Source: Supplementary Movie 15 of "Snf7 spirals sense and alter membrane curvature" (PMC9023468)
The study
The authors use HS-AFM to film purified budding yeast Snf7, the major ESCRT-III component, assembling into spiral filaments on supported lipid bilayers, and test how the spirals behave on flat, undulated and soft supports.

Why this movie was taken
It is one of several recordings of individual spirals on a soft support. Snf7 alone (about 3 µM; no Vps2 or Vps24) is on a DOPC/DOPS (6:4) bilayer over a PDMS layer about 10 µm thick. There are no cells and no fluorescent marker: grey level is surface topography (brighter presumably higher; no height scale is printed). The left panel is the time-lapse, with a clock in seconds from 0 to 258. By the end, two further panels show time averages, labelled s 0-46 and s 47-258. Scale bar 100 nm. The spiral followed is presumably the ring-like structure near the panel centre; neighbouring structures are also visible.

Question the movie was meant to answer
Does the topography of a single Snf7 spiral, including its innermost turn, change over time on a soft support, and if so, where and when?

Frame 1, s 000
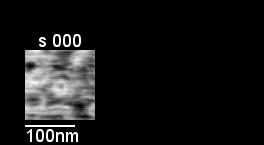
Snf7 is the main filament-forming subunit of ESCRT-III, which in cells helps bud membrane away from the cytosol and sever the bud neck, for instance when endosomes form intralumenal vesicles. Snf7 monomers open, bind negatively charged lipid (here DOPS) and polymerise into filaments that curl into flat spirals. Other work suggests the filament has a preferred curvature, so inner turns are bent too tightly and outer turns too little, and a spiral may store elastic energy like a spring that could be released either up or down (PMC6806514). A rigid support would probably hold that stress in the plane, whereas soft PDMS beneath the bilayer might let the filament and membrane move out of plane. With no Vps2 or Vps24, and no Vps4 listed, any such change would have to come from Snf7, the membrane and the support, with the scanning tip as a possible disturbance.

At the start, Snf7 has already assembled: the innermost visible turn forms a ring with its crest about 20 nm across and its outer edge about 33 nm across. It already stands higher than the filament around it and slightly higher than the large neighbouring spiral, so it may be bulging out of the plane. It encloses a small, shallow dimple, unlike the deep hole inside that neighbour. Turn number and handedness cannot be read from this single noisy scan.

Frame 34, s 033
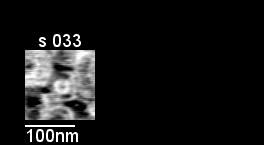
The Snf7 spiral holds its innermost turn above its own outer turn in every scan of these 33 s, so the raised ring is a stable state and not a flicker. Its crest stays about 20 nm across. A turn this tight is probably overbent, and one way to ease the strain on a soft support is to lift part of the filament, and perhaps the membrane beneath it, out of the plane.

The dimple inside the ring briefly fills in at about 3-6 s and is back by 8 s. This could be a short upward motion of membrane or filament, or a tip failing to follow so narrow a dimple. From about 8 to 20 s an outer turn about 50 nm across curves around the ring, separated from it by a gap. From 20 to 33 s that turn reads a little lower and is harder to follow, although contrast had settled by about 10 s and no longer changes much. The more loosely curved outer filament may have sunk slightly or be more mobile, while the tight inner turn keeps its height and width.

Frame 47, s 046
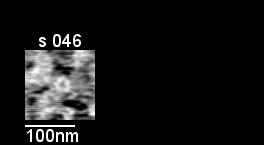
The Snf7 spiral stays in its starting state: a raised inner turn, with its crest about 20 nm and its outer edge about 31 nm across, surrounds a shallow dimple. The turn stands above both its outer arc and the large neighbouring spiral, so the bulge has now lasted 46 s without drifting up or down. The dimple is lost at about 35 s, when the whole ring blurs, again at 38 s, and at 42-43 s, when the centre reads as high as the rim, but it is back by 44 and 46 s. These fill-ins could be brief upward excursions of the membrane or the inner filament end, which soft PDMS would probably permit. A tip failing to follow so narrow a dimple would look the same.

An outer arc partly encircles the ring at 37 s and again at 42-44 s, so the outer turn is still attached and was probably just poorly resolved or moving. The arc fades again at 46 s while the inner turn remains, perhaps because the more loosely curved outer filament is more mobile. This closes the 0-46 s averaging window with no lasting change in the inner turn's height.

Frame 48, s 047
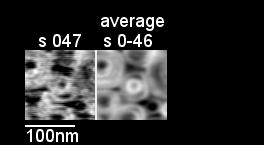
The Snf7 spiral's innermost turn drops toward the plane of its surroundings within about a second. The 0-46 s average shows clearly where it started: the inner turn stood higher than its own outer arc and the neighbouring spirals, and even its dimple was roughly level with the surrounding filaments, whereas several neighbours enclose deep pits.

At 47 s the centre has fallen furthest and reads as a pit about 14 nm wide. The rim around it is now only level with the large neighbour and its crest is wider, about 26-28 nm across instead of 20. An outer arc persists beyond a gap, so the spiral has not disassembled. The fastest reading is a snap from one shape to another: either an inner turn that had bulged upward falling flat, or an inner turn beginning to move out of the plane on the other side, into the soft support. Opening of the overbent turn or loss of some filament could also widen the crest. Contrast is within its earlier range, so it does not explain the drop, but this is one scan, so a brief tip disturbance remains possible.

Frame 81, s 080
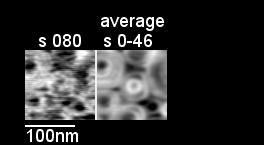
The drop that began at 47 s is complete by 48 s and has lasted: in none of the scans over the next 33 s does the innermost Snf7 turn stand above its neighbours. The centre is now a pit about 16-18 nm wide, seen in most scans from 48 to 68 s and again at 78-79 s. The rim around it is roughly level with its own outer turn and below the large neighbouring spiral. This holds through scans of both high and low contrast, so a display or tracking change is a weak explanation. At 69-74 s rim and pit nearly vanish, but neighbouring hollows blur too, so that is mostly poor resolution.

The rim's crest is 32-36 nm across, well outside the 20 nm crest of the raised ring, which now lies about where the pit's edge is. So the original inner turn may have tilted down into the pit, where the tip cannot resolve it, opened to a wider and less strained curve, or been partly lost. A fast drop and a steady low state would fit an overbent turn switching between two shapes. Whether stored elastic stress or a push from the tip triggered it cannot be told here.

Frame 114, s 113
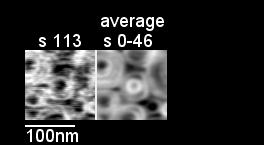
The Snf7 spiral's rim, roughly level with its outer turn until about 80 s, now sinks to or below it while the pit stays open. The centre briefly fills in at 80-82 and 84 s, around a deep scan at 83 s, and is then low in most scans, smeared at 91 and 102 s and strong from 107 to 113 s. The pit is about 18-19 nm wide and as dark as some neighbouring spirals' holes. From 0 to 46 s, the same spot was a shallow dimple inside the raised ring.

At 96 s a dim inner ring surrounds the hollow, separated by a gap from a brighter outer arc, and the average over 96-113 s shows the same order. The spiral may therefore be a shallow funnel, with the inner filament and the membrane beneath it dipping below the outer turn, which soft PDMS would allow. Contrast is high at 108-113 s, exaggerating the depth, but the inner rim is already low at 96 s, when contrast is moderate. Partial loss of the inner turn would also lower it and is not excluded.

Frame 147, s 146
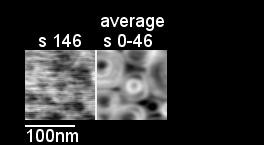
The Snf7 spiral holds its low state, now about 100 s after the drop, and in no scan does its innermost turn rise back above the neighbours. At 118 s, curved outer turns still wrap one side of the central pit, so the outer filament has kept its spiral form. From about 114 s the inner rim has recovered some height and is again about level with the outer turn, so the extra dip before 113 s has partly relaxed while the central pit remains.

The pit is about 19-20 nm wide and does not steadily widen, which suggests a settled shape rather than ongoing disassembly. At 130 s a broad rim, 30 nm or more across at its crest, encloses it. That is wider than the 20 nm crest of the raised ring, so it cannot show that the original inner turn is intact; it could be that turn opened out or another turn now exposed. The pit fades at 140-146 s, but neighbouring spirals and gaps fade too, so this is probably poor tip tracking rather than the centre rising. The persistence fits a second stable, dipped shape. Whether the tip helps hold it there remains open.

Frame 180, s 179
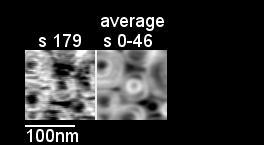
The Snf7 spiral keeps its concentric turns and its low centre, more than 130 s after the drop. From 152 to 162 s the whole field blurs, neighbours included, so these scans say little about its shape. When detail returns at 164 s, a closed inner turn surrounds the pit at once, with outer arcs beyond it and no part rising as the original ring did. At 168 s this inner turn is thin, with its crest about 30 nm across and separated from the outer turn by a shallow gap. It is the clearest evidence so far that a closed turn survives around the pit. Because the raised ring's crest was only 20 nm across, the same turn may have opened toward a gentler curve, or this may be a turn that lay just outside it.

Across 165-179 s the pit averages about 17 nm wide, no wider than before. It reads larger and elongated at 174 s, then irregular at 179 s while arcs still wrap one side. The inner turn may be flexing or shifting on the soft support, though scan noise could distort so small a hole. If the blur reflects lighter tip contact, the spiral did not spring back when pressed less, favouring a self-stable low state, but force is not shown.

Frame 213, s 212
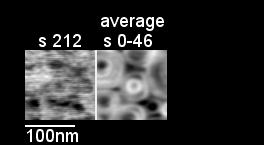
The Snf7 spiral remains in its low state, now about 165 s after the drop, but its pit becomes shallower partway through. Its turns are still concentric: at 190 s an inner rim surrounds an elongated hollow with outer arcs beyond it, and at 201 s a ring and an outer arc are again traceable. A patch on one side of the rim reads high at 190 s but does not persist as a raised ring, so it is not a return to the starting shape.

The hollow is clear at 184-190 s, and from 196 s it is only about 60% as deep below the same rim, while its width stays near 17 nm. The inner filament or membrane may have relaxed upward part of the way. One neighbouring spiral's hole also becomes shallower while another keeps its depth, and contrast is falling, so weaker tip tracking into narrow pits could explain some of the change but perhaps not all. At 206-212 s the turns are barely resolved, yet the spiral's middle still does not stand above its surroundings. This again favours a lasting low shape with some freedom in depth, without revealing what triggered the drop.

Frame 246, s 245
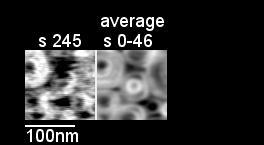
The Snf7 spiral still shows no return to its raised state almost 200 s after the drop, but its outline is now incomplete. From 218 to 239 s, neighbouring spirals fade along with it, so these scans mostly reflect poor tip tracking and can't show whether the inner turn moved briefly. When detail returns at 240-242 s, a low hollow reappears, with part of a rim curving around it.

From 243 to 245 s, an arc remains high along one side of the hollow, while the other side is dim and a deep gap reaches close to the spiral. The large neighbouring spiral has stood above the followed spiral's rim ever since the drop, but the difference is now much greater than it was around 200 s. The spiral as a whole may therefore have sunk, tilted or lost filament on its dim side. Contrast has jumped across the field, suggesting altered tip contact, so a harder press on a soft, weakly supported spiral would look similar. Three scans cannot establish disassembly.

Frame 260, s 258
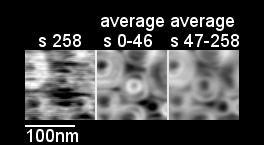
The Snf7 spiral ends in its low state, and in the last 12 s it also looks displaced. A small ring around a low hollow is traceable in most scans from 248 s, but the hollow lies about 14-16 nm from where the pit had been, while the large neighbour's hole has hardly moved. A deep band now crosses the ground where the spiral's other side lay. The spiral may have slid or partly broken up on the soft support, perhaps under the tip, although streaking makes the position uncertain.

The 47-258 s average sums up the low state: an outer turn about 50-55 nm across, nearly the same footprint as before, around a dim rim about 32-36 nm across and a pit about 19 nm wide. The 0-46 s average had a raised ring with a 20 nm crest and a shallow dimple. The neighbours' pits are no deeper, so a global contrast or tracking change cannot explain this local reversal.

The simplest reading is that the overbent inner turn changed its out-of-plane shape once, at 47-48 s, from standing above the outer turn to a pit. Lost filament at the centre remains possible. The trigger, stored elastic stress or tip force, is unknown. In cells, such a switch could perhaps help Snf7 start deforming membrane, but this movie does not test that.

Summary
Snf7 polymerises on negatively charged membrane into flat spirals. Other work suggests that their inner turns are bent more tightly than the filament prefers, so they may store elastic energy (PMC6806514). Here Snf7 alone, on a bilayer over soft PDMS, has already formed a spiral packed among others at 0 s. In every scan from 0 to 46 s its inner turn, with its crest about 20 nm and its outer edge about 32 nm across, stands above its outer turn, around a shallow dimple. On average it also stands above the neighbouring spirals. Brief fill-ins of that dimple do not last.

At 47-48 s the inner turn drops, within one to two scans. The centre then reads as a pit about 16-20 nm wide, inside a lower rim 32-36 nm across, while an outer turn about 50 nm across still encircles it. That rim sinks to or below the outer turn at about 81-113 s and then recovers, and the pit becomes shallower from 196 s. No clear scan afterwards shows the raised ring returning, although many are blurred. From 243 s the outline is incomplete, and from 248 s a small hollow lies about 14-16 nm away, so the last scans may record sliding or damage. The simplest reading is an inner turn that switched its out-of-plane shape, with partial loss of that turn still possible.

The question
Yes: one Snf7 spiral changes topography, and the change lies in its innermost turn and centre. The movie answers where and when clearly, but the nature of the change only partly. The 0-46 s average shows a raised ring with a shallow dimple, and the 47-258 s average shows a pit inside a low rim, with the outer turn kept. The scans at 46, 47 and 48 s place the switch, and those at 61, 113 and 168 s support its persistence. No height scale is printed, the scans are noisy, and there is one event without a rigid-support control in the same movie, so neither its cause nor its dependence on softness is shown. Whether the raised or the pitted form is the more strained one is also not shown.

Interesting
1. Only the followed spiral shows this reversal, and neighbours' pits do not deepen, so each spiral may switch independently. I am moderately confident. Scoring switch times across many spirals would test for coupling between neighbours.

2. The crest bounding the hole moves outward from about 20 to 32-36 nm, while the outer turn keeps its footprint. The overbent inner turn may tilt down into the pit, open toward a gentler curve, or lose subunits. I cannot choose between these from this movie. In another Snf7 recording of the study on the same kind of soft support (Supplementary Movie 16), a spiral's centre drops into a pit four times and fills again each time, within seconds to about half a minute. There, reversible shape change is easier to explain than repeated loss of filament, so I lean that way here. Calibrated height profiles, faster scans through the switch and repeats at different tip forces would test it.

3. Here the inner turn starts raised, whereas in the before-average of another recording (Supplementary Movie 14) it is about level with its outer turns, and that centre too ends as a pit. The pit may therefore be the shared outcome, with the inner turn pushed down into the soft support, and the raised start a particular feature of this spiral. I am unsure, since a tip cannot follow narrow pits well and grey levels are not calibrated. Sharper tips, or cryo-electron tomography of spirals on deformable membrane, could show where the filament and membrane go.

